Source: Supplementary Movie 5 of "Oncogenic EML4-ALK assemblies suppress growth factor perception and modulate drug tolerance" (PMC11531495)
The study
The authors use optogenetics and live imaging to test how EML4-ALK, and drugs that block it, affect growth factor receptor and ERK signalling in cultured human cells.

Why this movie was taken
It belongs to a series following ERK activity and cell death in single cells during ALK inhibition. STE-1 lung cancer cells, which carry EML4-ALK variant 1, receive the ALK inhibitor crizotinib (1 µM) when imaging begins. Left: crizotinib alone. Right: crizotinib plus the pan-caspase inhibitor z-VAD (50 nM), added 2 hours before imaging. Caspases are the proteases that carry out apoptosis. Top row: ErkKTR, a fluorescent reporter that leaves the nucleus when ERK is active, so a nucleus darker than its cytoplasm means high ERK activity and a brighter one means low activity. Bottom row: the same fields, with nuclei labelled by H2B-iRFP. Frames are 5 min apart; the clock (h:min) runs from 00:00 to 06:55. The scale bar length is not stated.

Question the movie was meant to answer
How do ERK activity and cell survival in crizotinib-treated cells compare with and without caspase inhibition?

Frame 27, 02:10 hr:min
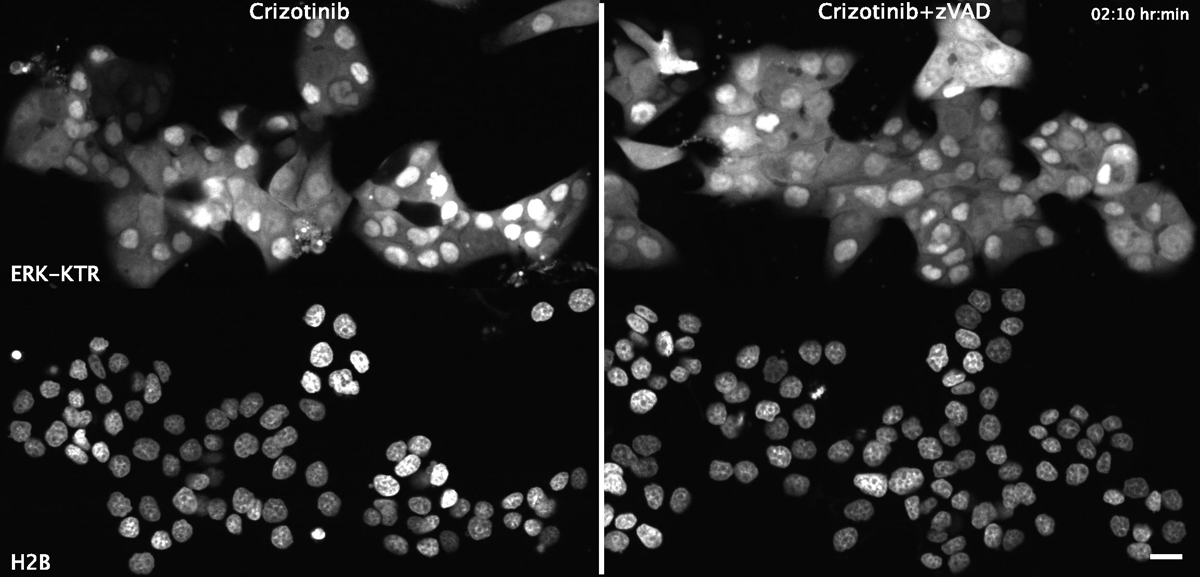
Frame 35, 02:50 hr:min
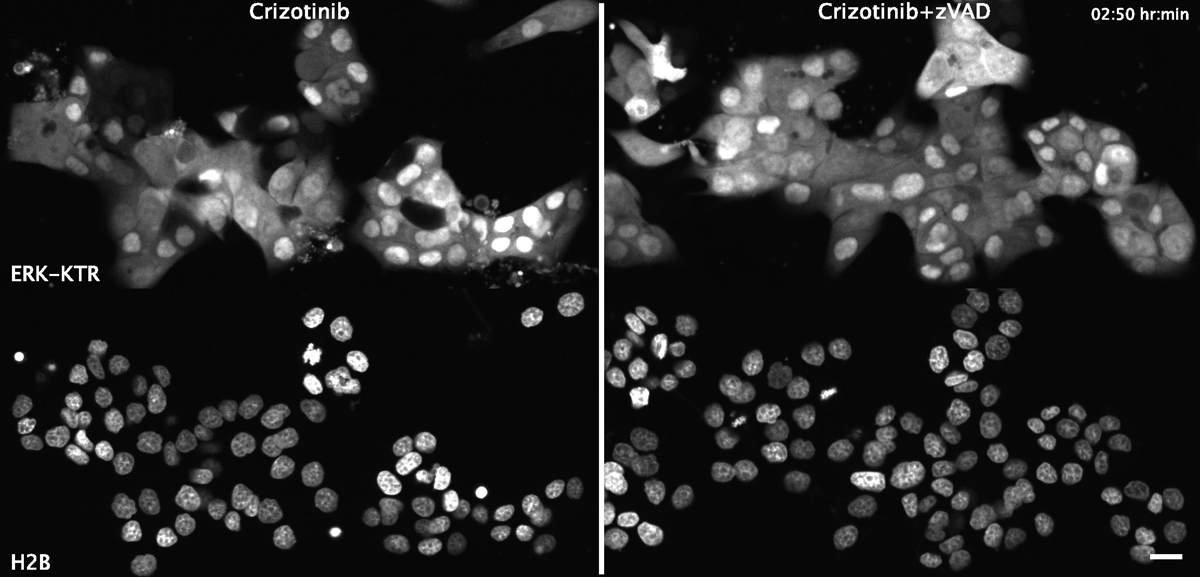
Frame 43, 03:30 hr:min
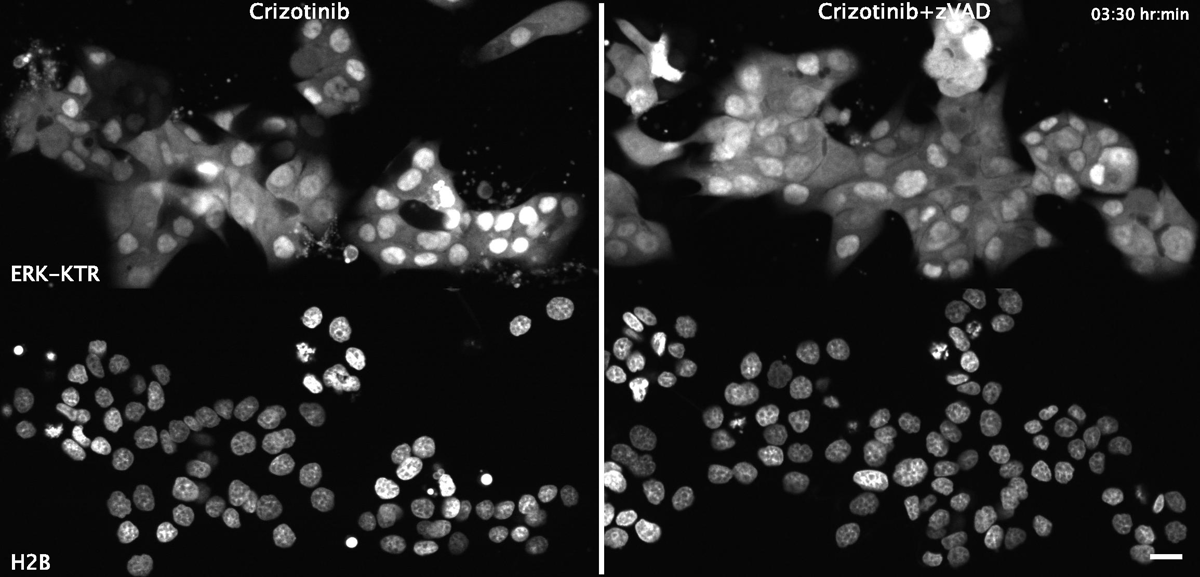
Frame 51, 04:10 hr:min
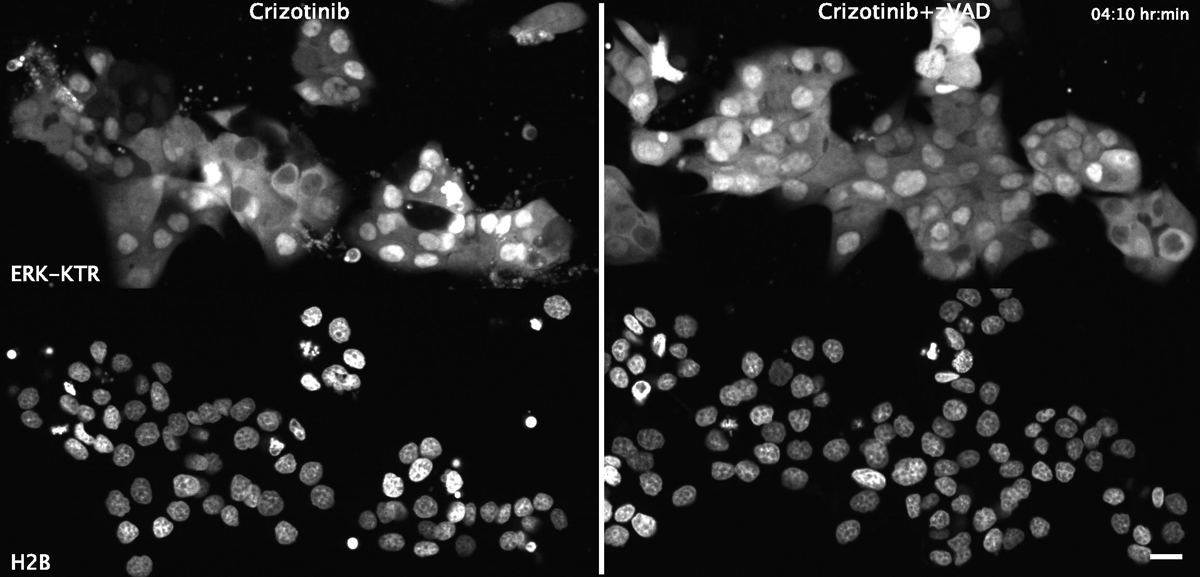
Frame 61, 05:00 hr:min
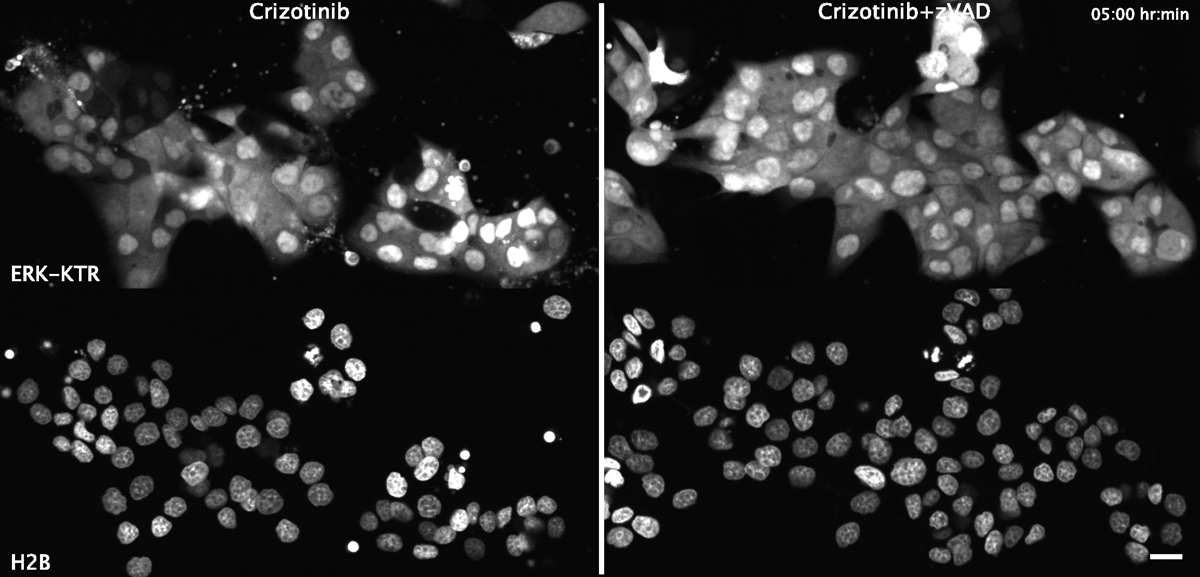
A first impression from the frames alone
Groups of caspase-inhibited cells reactivate ERK together with no visible neighbouring death. Seen: ErkKTR empties from adjoining nuclei in the right-hand cluster near 03:55, then in the outermost and left-edge clusters near 04:05-04:10, and refills within roughly 10-20 minutes. No fresh blebbing or chromatin collapse lies beside them. A similar pulse starts in the main sheet at 06:55. Known: apoptotic epithelial cells can trigger EGFR-ERK waves in neighbours, in some systems needing caspases. Inference: once ALK is blocked, living cells may themselves release ligand or be excitable enough to fire without a corpse. Residual caspase activity at 50 nM z-VAD, or a source out of field, remains possible.

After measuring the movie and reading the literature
Caspase-blocked cells still fire ERK in groups
In one imaged field of lung cancer cells given an ALK blocker and a caspase blocker, 11 of 24 cells in three small groups briefly switched ERK on with no fresh corpse seen inside the groups, largely as the source paper had reported; one group fired just as a cell in its middle divided.

What cannot be answered comes first: nothing in this movie reports mitochondrial permeabilisation, ligand or caspase activity, and I could not test pulse distance to deaths, because the z-VAD field gave no reliable death list. The sender of these pulses is therefore inferred.

The pulses themselves are seen. In one z-VAD field, 11 of 24 cells in three small groups switch ERK on: four of eleven in the right-hand cluster (f48-50), four of eight in the outermost (f51-52), three of five at the left edge (f50-51). Ratios rise about 1.5- to 4.3-fold and fall back within a few frames, and raw images show interphase nuclei emptying and refilling. Repeated frames, saturation and focus do not explain this. Across each field pulses are grouped beyond chance (61 v 26 pairs with z-VAD, 63 v 23 without) and similarly frequent (0.134 v 0.147 per cell-hour).

By eye, no fresh corpse lies inside these clusters. The field is not clean, though: a condensed body sits about 200 px from the right-hand cluster, and a blebbing cell lies near the left-edge cluster, which the frame cuts. The outermost cluster surrounds a dividing cell whose chromatids are apart at f51, while its neighbours' nuclei empty at f50-52.

Is division a trigger? The evidence does not establish it. Neighbours pulsed at three of three z-VAD anaphases (8 of 19 cells) but none of eleven at the one crizotinib-alone anaphase, and against other places at the same time the four together give p=0.14. One responder starts before the chromatids part. The right-hand cluster pulses twice with no division or death seen in it.

The paper already carries the main result: 10-20 min pulses in small clusters that need EGFR and partly MMPs, and that persist when z-VAD prevents death, attributed to ligand shedding before caspases act. I read the S9 caption but could not see its panels. Missing visible apoptosis is thus expected and does not show that healthy cells are the senders, although living oncogene-expressing cells can send such waves in another system. In Movie S4, viewed by eye, ALKi pulses recur mostly beside dying cells.

My judgement: the observation holds in this field; whether living cells fire without a committed sender cannot be decided. A MOMP and caspase sensor, a z-VAD dose series, and many anaphases aligned with and without EGFR and MMP inhibitors would decide it.

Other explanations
1. Living, uncommitted cells release ligand or fire spontaneously. For: the right-hand cluster pulses at f37-40 and again at f48-50 with no death or division seen in it. Against: hidden MOMP, diffusing ligand or a field-wide burst would look the same. About 20%.
2. A dividing cell triggers its neighbours. Counter-evidence first: against other places at the same time, all four anaphases together are not significant (0.31 v 0.18, p=0.14); singly p=0.33 (f38), 0.11 (f51), <0.01 (f77), 1.00 (crizotinib alone, f53, 0 of 11 neighbours). The first outermost responder is up at f50, before chromatids are apart. Two of three clusters have no division seen in them. For: neighbours pulsing 2 of 6, 4 of 8 and 2 of 5 at the three z-VAD anaphases, v 2-7% at the same places at other times. Two of these four events were noticed before testing. About 10%.
3. Incomplete caspase block at 50 nM z-VAD, or an out-of-field or out-of-plane corpse; left-edge cluster most exposed. Untested. About 13%.
4. Segmentation, focus or a cell's own pre-division KTR shift. Several interphase nuclei empty and refill in raw frames while H2B stays sharp; about 2%.

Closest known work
Nearest, opened in passages: PMC11531495 (source). Same cells, drugs, pulses and z-VAD result. Left as new: only that these three clusters show no corpse inside them, and that one of them surrounds a division; neither identifies a sender.
PMC7498266 (Aikin 2020, opened in passages): living MCF10A cells with sustained ERK drive ERK waves in neighbours through ADAM17-AREG-EGFR, and spontaneous deaths do likewise; so a corpse is not required in principle. Differs: oncogene induction, no ALK inhibitor or z-VAD.
PMC11308913 (opened in passages): apoptosis-induced ERK waves in MCF10A; cites Gagliardi 2021, not opened.
PMC8548211 (abstract opening only): several EGFR ligands carry ERK waves in collective migration.
PMC7615346 (abstract opening only): Erk dynamics and 'mitotic erasure' in early embryos.
Searches for neighbour ERK activation by dividing cells returned no direct match; a short search.

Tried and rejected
First pulse detector gave many false peaks (scale bar, saturated cells, overlapping nuclei); replaced with one requiring a nuclear fall. Automatic anaphase finder was mostly false; four anaphases were confirmed by eye. The same-place time-shuffle for divisions looked strong (0.31 v 0.06, 0 of 5,000 draws as high) but ignores field-wide bursts; the same-time place test removed significance (0.31 v 0.18, p=0.14). Shared timing of the two fields was weak (r=0.27 in 5-frame bins). Death-distance shuffle not run: no reliable death list with z-VAD. Divisions were not counted in Movie S4, which has no H2B channel.

